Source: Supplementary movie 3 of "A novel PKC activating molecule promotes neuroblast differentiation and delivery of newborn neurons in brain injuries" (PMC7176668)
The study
The authors test a plant-derived diterpene, EOF2, for effects on protein kinase C (PKC), on growth factor release and on the formation of new neurons, in cultured cells and in injured mouse brain.

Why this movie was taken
It belongs to a set of live assays of neuregulin 1 (NRG1) release. HEK293T cells were transfected with mCherry-NRG1-GFP (mCherry on the N-terminal ectodomain, GFP on the C-terminal end), serum-starved, and given the general PKC inhibitor Gö6850 30 min before EOF2 (5 µM). The inhibitor dose is given as 1 µM in one place and 5 µM in others. The condition is taken from the text and file order; no label confirms it. Colour is not a dye: each pixel codes the mCherry/GFP ratio, on a scale running from red to blue (red taken as high; limits not given here). Loss of the ectodomain should lower the ratio. Single panel, 40× objective, one image per minute, treatment about 180 min; no clock or scale bar.

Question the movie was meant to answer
Does the mCherry/GFP ratio change over time in cells given EOF2 together with Gö6850, and if so, when and where?

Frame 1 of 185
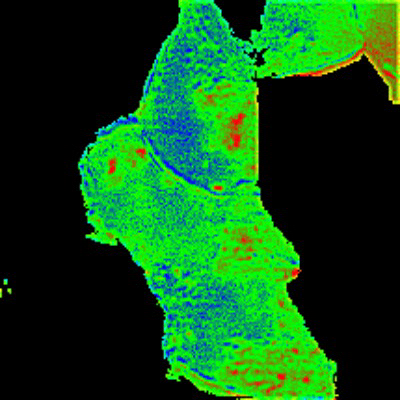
These are HEK293T cells in close contact, making a tagged pro-neuregulin 1. This membrane-spanning precursor normally travels through the secretory pathway to the cell surface, where metalloproteases such as ADAM17 can cut off its growth-factor-bearing ectodomain. In other work, PKC activity promotes this shedding. Here the cut would release mCherry into the medium and leave GFP on the cell-bound stub, lowering the ratio. Gö6850 should block the PKC step, so the experiment asks whether EOF2 can still trigger shedding.

At the start most of the cell area holds an intermediate ratio, so both tags are present, but they are not evenly matched. Small high-ratio clusters sit off to one side in several cells; these are probably secretory or endolysosomal compartments, and in acidic ones GFP dims while mCherry persists. Broad, smoother low-ratio areas lie beside them, perhaps over nuclei or where cleaved C-terminal fragments collect, though no nuclear marker confirms this. One neighbour at the edge of the group has a higher ratio throughout, so cells differ at baseline. Paired high and low lines along cell borders could come from slight channel misalignment, so they are weak evidence for surface cleavage. A single frame cannot show release; this is the reference.

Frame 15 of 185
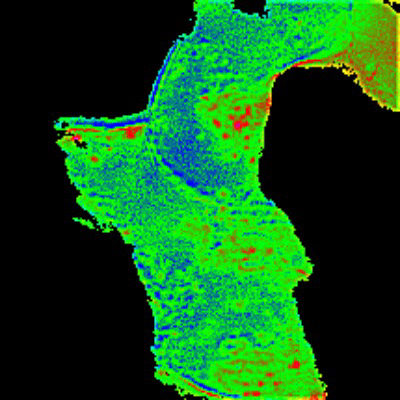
Over these roughly 14 minutes the cells keep their ectodomain signal: the mCherry/GFP ratio stays intermediate across most of the group, with no cell-wide fall, and the brighter-ratio neighbour remains high. That fits little net shedding, as expected if Gö6850 blocks PKC, but it is early, the moment of EOF2 addition is not marked, and newly made NRG1 could mask modest loss.

The cells are nonetheless active. The side cell draws its rounded flank out into a pointed protrusion within about six minutes and then keeps it, while the upper cell broadens its contact with its neighbour, probably by actin-driven spreading. High-ratio compartments regroup from minute to minute, and the upper cell's cluster resolves into separate spots, suggesting vesicle traffic, probably along microtubules, rather than release.

Paired border lines place low above high whether that side faces into or out of the cell, strengthening the misalignment explanation over surface cleavage.

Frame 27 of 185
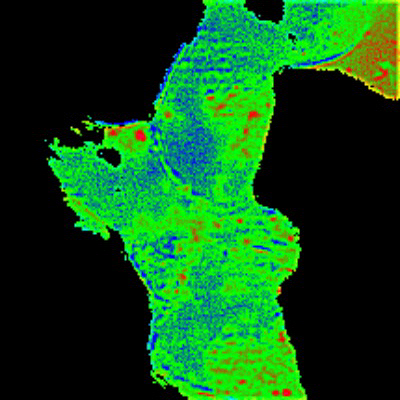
The cells still hold their ectodomain: after another 12 minutes the mCherry/GFP ratio remains intermediate across the group, with no sustained fall inside cells or along their free edges. This continues to fit little net shedding under Gö6850, though without the EOF2-only movie it cannot be credited to the inhibitor.

The side cell remodels its protrusion, which is not as stable as I implied. It first fills gaps near the tip and pushes the flank outward; then, within the last few minutes, the upper margin frays and a gap opens behind it. This probably reflects a thin, actin-driven lamella retracting or dropping below the signal mask, so the gap need not be a tear. Meanwhile its high-ratio spots gather into a large cluster beside the neighbouring cell, suggesting endosomal or secretory compartments carried inward or fusing. The upper cell's cluster becomes sparser while the middle cell shows more scattered spots; that is more likely trafficking or focus than cleavage, since surrounding ratios barely change.

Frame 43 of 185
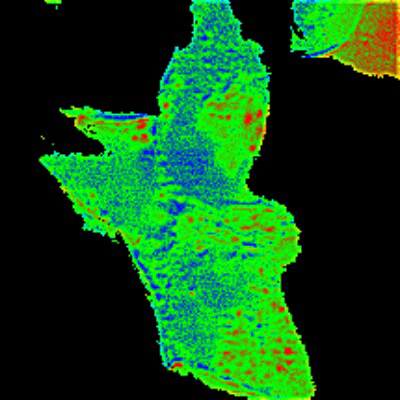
The cells are rearranging their contacts while keeping their ectodomain. The mCherry/GFP ratio is intermediate at both ends of the interval, but it dips in all the cells together three times: deepest about two minutes in, then near 8 and 15 minutes. The first and last dips clear within one image and the middle one within two. That is too fast, synchronous and reversible for shedding, so probably a focus or exposure fluctuation. The low-shedding reading holds, still without proof that Gö6850 is the cause.

The upper cell has lost its visible bridge to the neighbour beside the high-ratio cell. The bridge stays broad for about four minutes, collapses to frayed strands within about two more, and has parted by ten minutes; the gap then widens as both sides withdraw, probably through actomyosin contraction, although a very thin tether could lie below the signal mask. The high-ratio neighbour rises, the opposite of shedding.

The side cell's gap opened outward into a notch early on, favouring retraction of a thin lamella; its upper arm then re-extended, leaving two prongs. Its large high-ratio cluster now appears as several spots, and the lowest cell's spots are more widespread, consistent with continued vesicle traffic.

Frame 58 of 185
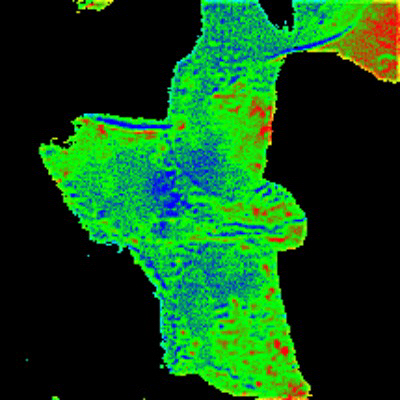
The cells rebuild contacts and lamellae without a group-wide loss of ectodomain: the mCherry/GFP ratio stays intermediate, and the high-ratio neighbour rises a little further. Low net shedding under Gö6850 still fits best. The exception to watch is the low-ratio patch where the side, upper and middle cells meet, which more than doubles in area, growing through most of the interval and becoming most distinct in the last few minutes. It could mean local C-terminal fragment enrichment, but overlapping cell edges or focus could also produce it.

The upper cell regains its bridge to the neighbour within about two minutes and keeps it, though it thins to a strand midway; either a thin tether had persisted below the signal mask, or protrusions quickly re-met. The side cell refills most of its notch in an uneven, back-and-forth advance, suggesting renewed actin-driven spreading. The upper cell's high-ratio compartments pack against its free margin by mid-interval and stay there, consistent with outward vesicle transport, though docking or exocytosis is not resolved.

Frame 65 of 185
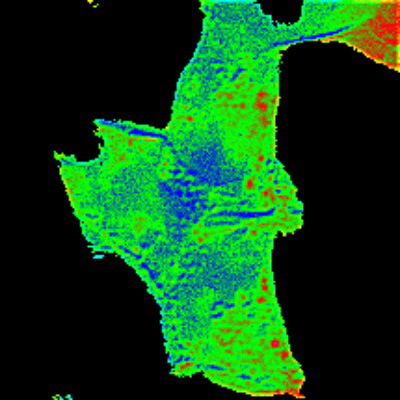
The side cell pulls in its leading edge rather than continuing to spread, so the refilled notch noted earlier was only temporary. Its tip draws back gradually while the notch deepens between two prongs, most clearly in the last few minutes. Thin, partly detached strands remain at its lower corner and resemble retraction fibres, where adhesions probably held while actomyosin pulled the cell body inward. The middle cell also shrinks its rounded free lobe into a smaller, ragged one late in the interval. The bridge to the high-ratio neighbour thins for about a minute, then recovers.

The cells still show no group-wide ectodomain loss, and the neighbour's mCherry/GFP ratio stays high. The low-ratio patch persists, now stronger at the base of the upper cell. Its growth alongside these contact changes suits altered cell overlap or height, though local C-terminal fragment enrichment remains possible. High-ratio spots become strung along the upper cell's margin toward the middle cell's lobe, probably through vesicle redistribution.

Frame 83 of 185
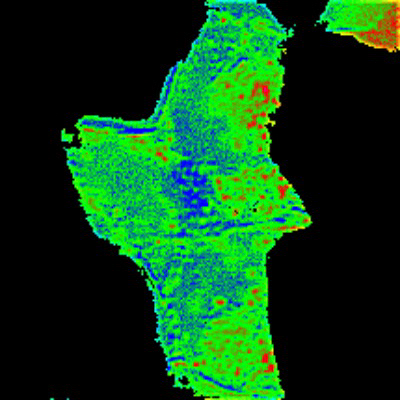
The cells keep remodelling their edges with at most a slight change in overall mCherry/GFP ratio. The side cell re-advances, closing its notch between about 6 and 9 minutes into the interval, probably by renewed actin polymerisation. High-ratio spots mark this new margin, but thin edges give noisy ratios. It does not hold: gaps reopen behind the tip, leaving an apparently separate fragment. The middle cell meanwhile draws its ragged lobe into a point.

The upper cell's bridge to the high-ratio neighbour thins, partly recovers, then is missing from the last image, where a wide gap shows. Recoil under actomyosin tension could do this, but a dim tether below the signal mask may persist; the upper cell's free edge turns ragged at the same time.

The low-ratio patch fades at the upper cell's base but deepens at the cell junction, where its ratio is now clearly lower than anywhere at the start. Local build-up of C-terminal fragments fits this, and so would changing cell overlap or a weak, background-dominated signal. The neighbour's ratio falls modestly, reversing its earlier rise. Shedding could do this, but so could its changing shape or height.

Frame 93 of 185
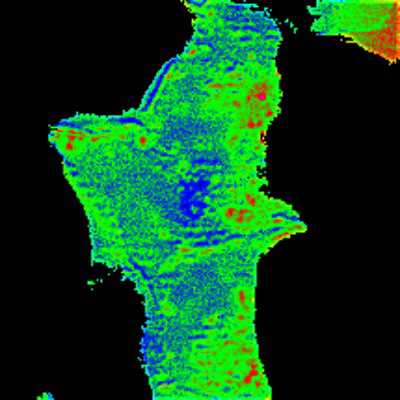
The cells keep shifting their adhesions while their mCherry/GFP ratio starts a slow, slight decline: clearly low-ratio area grows modestly, and the cell bodies drift a little lower outside the patches too. Slow basal shedding or faster bleaching of mCherry could both do this. A dip shared by all cells about six minutes in clears in one image, so it is not shedding. The high-ratio neighbour's modest fall hardly continues.

The junctional patch deepens and enlarges, the strongest local change; fragment build-up and cell overlap both remain possible. The lowest cell shifts its upper part sideways, both flanks moving the same way, and a new low-ratio patch appears along its advancing margin and persists; a thin, newly spread edge with uneven channel signal is at least as likely as local shedding.

The side cell's tip becomes continuous again within about five minutes, so the apparently separate fragment was probably joined by a lamella too dim for the mask. The tip gathers high-ratio spots, while the lower corner leaves strands resembling retraction fibres. The middle cell narrows its lobe late. The upper cell's bridge to the neighbour reappears as a thin link for one image, then is lost again, leaving only fragments; its earlier loss was therefore not a clean break.

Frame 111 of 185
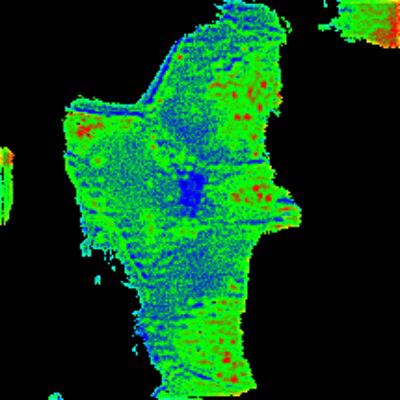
The cells draw into a more compact group while mostly holding their ectodomain. The mCherry/GFP ratio stays intermediate and is almost level across the interval, so low net shedding still fits best. The side cell pulls its pointed tip into a blunt corner, mostly in the first half of the interval, and its lower corner leaves strands resembling retraction fibres. The lowest cell narrows late and brings its far end into view, probably because actomyosin tension outlasts some adhesions. The upper cell shows a full wedge-shaped protrusion in one image only, so a thin sheet briefly rising above the signal mask is as likely as true extension and withdrawal. The middle cell's lobe turns blunt. The high-ratio neighbour backs away, so its smaller high-ratio area partly reflects what remains in view.

The lowest cell's marginal low-ratio patch shrinks as strands form there, favouring thin-edge signal over shedding. The junctional patch persists and becomes compact without spreading, so C-terminal fragment enrichment or cell overlap both remain possible. High-ratio spots disperse in the upper cell, consistent with continued vesicle traffic. Another cell edge enters beyond the side cell.

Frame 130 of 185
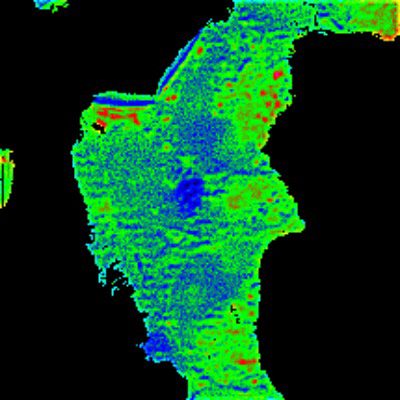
The upper cell reconnects with the high-ratio neighbour: both edges approach, a thin, intermittent link appears by about six minutes, and by 13 to 19 minutes it is a broader bridge with gaps in it. Renewed actin-driven protrusion probably lets adhesions re-form; whether a dim tether guided it is unclear. The side cell opens a hole beside its high-ratio cluster, which becomes a notch, refills between about 10 and 13 minutes, then starts to open again, suggesting a thin lamella cycling through retraction and spreading. The middle cell draws its lobe to a fine tip and pulls it back within three minutes.

The mCherry/GFP ratio continues its slow, slight decline. The neighbour reads lower at the end, but all the cells dip together for one image just then, so little of this is its own. The junctional patch keeps its size and becomes still lower in ratio.

On the lowest cell, the marginal low-ratio patch I thought was fading returns as frayed strands and fills into a lasting lobe. These strands and the side cell's lower fringe vanish together for one image early on, as dim sheets near the mask would, so its ratio is unreliable. Small gaps also flicker open near the lowest cell's opposite flank, probably another thin region.

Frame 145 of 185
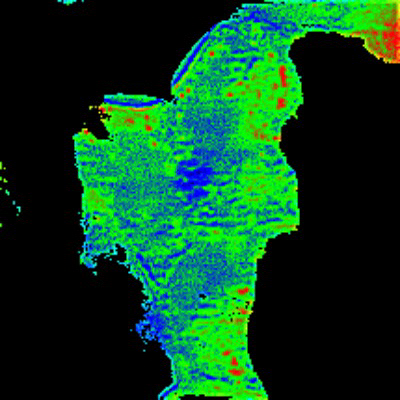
The cells keep their contacts under tension, and the high-ratio neighbour now argues against shedding there: it returns to a strongly high mCherry/GFP ratio, wavering first and then holding over the last few minutes as more of its body comes into view. Its earlier lower reading was therefore probably shape or position, not lasting cleavage. Its bridge to the upper cell persists. The other cells stay near their slightly lowered ratio.

About six minutes in, all the cells dip in ratio for one image, and the side cell's lower lamella and the lowest cell's marginal lobe vanish from view, then return in the next. Shedding could not reverse so fast; a focus or exposure fluctuation hiding thin sheets probably explains both.

The side cell briefly seals its hole, then loses the margin within about seven minutes. A thin arm almost spans the notch, but breaks into fragments again, suggesting lamellar protrusion repeatedly losing to retraction. High-ratio spots sit on both lips. The middle cell sharpens its lobe to a fine tip, then replaces it with a blunt edge, while the upper cell bulges and its compartments line up along that margin, probably through vesicle transport.

The junctional low-ratio patch becomes more broken up without deepening further, and the lowest cell's marginal lobe frays; local fragment enrichment remains unproven.

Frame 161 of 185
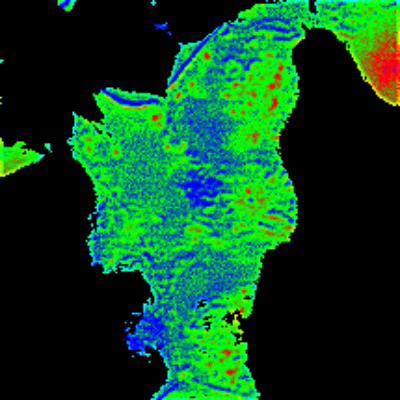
The cells keep most of their ectodomain while their thin edges cycle, and the low-ratio margins now look less like cleavage. The side cell's lower lamella and the lowest cell's marginal lobe vanish together in the first image of the interval, return in the next, vanish again, and are back a minute later. Cells could hardly retract and rebuild both edges in step that fast; these are probably thin, dim sheets near the signal mask, where ratios are unreliable. The junctional low-ratio patch stays compact without spreading and remains unexplained.

The side cell closes its notch by five minutes, reopens it, then partly refills it, while its lower lamella spreads to a point and retracts, probably through alternating actin protrusion and actomyosin pull. The lowest cell's opposite flank repeatedly opens gaps near its high-ratio spots.

The upper cell's bridge thins late and is nearly parted, though a tether may persist. The high-ratio neighbour enlarges in view, its mCherry/GFP ratio still high, again opposing shedding there. A new cell edge extends toward the side cell in the last few minutes and a thin link joins them for one image, then is gone.

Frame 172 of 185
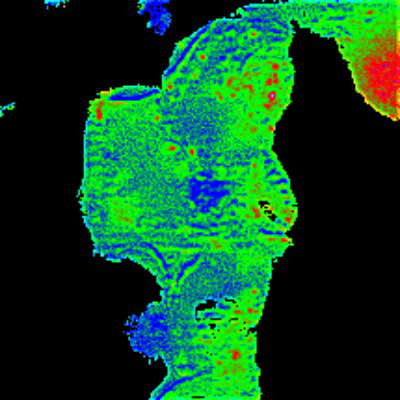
The side cell makes and loses a contact with the cell that had been extending toward it. Their edges meet within about two minutes and the bridge broadens, then parts between six and seven minutes. The newcomer draws almost out of view by the end, suggesting adhesion that failed under actomyosin tension. Just before parting, the mCherry/GFP ratio drops along the side cell's end of the bridge; that is probably thinning or movement between channel exposures, since the drop does not spread into the cell body. About eight minutes in, all the cells dip in ratio for one image and recover, so that dip is not shedding either.

The side cell then holds a smooth, straight flank with its notch closed, and high-ratio spots collect at its upper corner, consistent with vesicles moving outward. The upper cell's bridge to the high-ratio neighbour recovers and broadens, so that near-parting was temporary. A strongly low-ratio sheet, probably the edge of another cell, grows beside the upper cell's outer margin.

The lowest cell's gaps widen inside its body and a small one opens in the middle cell late, probably where signal falls below the mask. The lowest cell's low-ratio lobe rounds up and the junctional patch stays compact. The cell bodies show no further sustained fall, and the neighbour remains high.

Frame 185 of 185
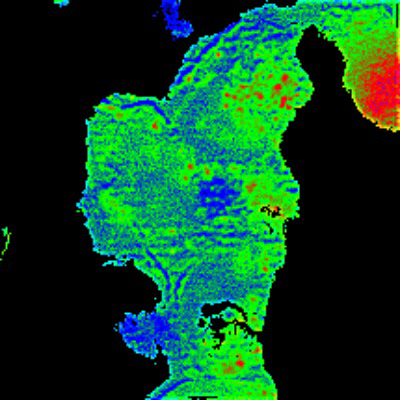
The cells finish the recording with much of their ectodomain still in place: the mCherry/GFP ratio is nearly level over these last minutes and the high-ratio neighbour remains high. It is not unchanged from the start, however. Over three hours the cell bodies have drifted down by about 15% of their starting position on the colour scale, and clearly low-ratio area has risen from about 6% to 19%. A companion movie from this set that is probably the vehicle control drifts about as much, and the one that is probably EOF2 alone falls by over 40%. The slow drift therefore looks like basal shedding or mCherry bleaching, with little EOF2-driven shedding left, as expected if Gö6850 blocks PKC; the companions carry no condition labels.

The upper cell bulges toward the neighbour, mostly in the second half of the interval, while their bridge frays, breaks for one image and looks continuous again, probably protrusion working against tension. Its high-ratio compartments spread inward and its most extreme spot fades, while the side cell's corner cluster disperses, consistent with vesicle traffic or acidity changes rather than proven release.

The lowest cell's gaps merge and reach its free edge, and smaller gaps come and go in the middle cell, probably thin regions below the mask. The low-ratio lobe shrinks, then partly refills, and the junctional patch stays compact, its cause unresolved.

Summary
These HEK293T cells carry pro-NRG1 in the secretory pathway and at the surface, where metalloproteases such as ADAM17 can cut off its ectodomain. In other work PKC promotes that cut. Here it would release mCherry, leave the GFP stub and lower the ratio. Over about 184 minutes most of the cell area kept an intermediate ratio, but it drifted slowly down, mostly between about 70 and 130 minutes. Shared dips near 28, 34, 41, 88, 128, 135 and 168 minutes cleared within one or two images, so they were probably focus or exposure fluctuations.

The cells were otherwise active. The side cell extended a protrusion in the first quarter hour, then repeatedly opened and refilled a notch until it held a closed flank by about 171 minutes, probably through actin protrusion opposed by actomyosin tension. The upper cell's bridge to the high-ratio neighbour was lost by 36 minutes, back by 44, lost again from 82 to 84 after a one-image return, remade from about 115, and frayed later. High-ratio compartments regrouped throughout, consistent with vesicle traffic. Gaps flickered in the lowest cell from about 113 minutes, enlarged from about 147 and reached its edge by the end.

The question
The movie answers this partly. The ratio did fall, but slightly: cell bodies moved down by about 15% of their starting position on the colour scale, and clearly low-ratio area rose from about 6% to 19%. In the same set, movie 1 (probably vehicle) drifted about as much, while movie 2 (probably EOF2 alone) fell by about 43%, with over half its area clearly low. So EOF2-driven shedding looks largely absent here, as expected if Gö6850 blocks PKC. The conditions are inferred from file order, the colour scale is not calibrated, and this is one field per condition; the shared drift could be basal shedding or mCherry bleaching. Local changes were larger: a low-ratio patch at the cell junction grew from about 35 minutes, deepened until about 130 and then persisted; a low-ratio lobe on the lowest cell's margin appeared near 87, shrank and lasted from about 120. The neighbour rose to about 57 minutes, sagged as it left the view, and ended strongly high. EOF2 addition is unmarked, and new synthesis could hide loss.

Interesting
First, the neighbour kept a higher ratio throughout and did not share the net decline. It may process, degrade or acidify the tagged protein differently, or simply express more of it. I am confident of the difference, not the cause. Separate channel intensities, pH calibration and an uncleavable NRG1 mutant would help.

Second, the compact junctional low-ratio patch deepened while the cells around it changed shape. It could hold C-terminal fragments, or reflect a nucleus, cell overlap or background error. Confidence in cleavage is low. Confocal stacks with membrane and nuclear markers, with and without a metalloprotease inhibitor, would separate these. The marginal lobe is less reliable, since it vanished and returned within single images. Protrusions do lose ratio first in HEK293T cells given a PKC activator [PMC4929465], so thin low edges deserve the same inhibitor test.

Third, high-ratio spots often gathered at margins, including remodelling ones. With a similar probe, mCherry-only dots disappear when bafilomycin A1 blocks acidification [PMC4929465], so acidic endolysosomes where GFP dims are likely, though secretory carriers are not excluded here. Rab and LAMP1 markers, bafilomycin and nocodazole would test this.

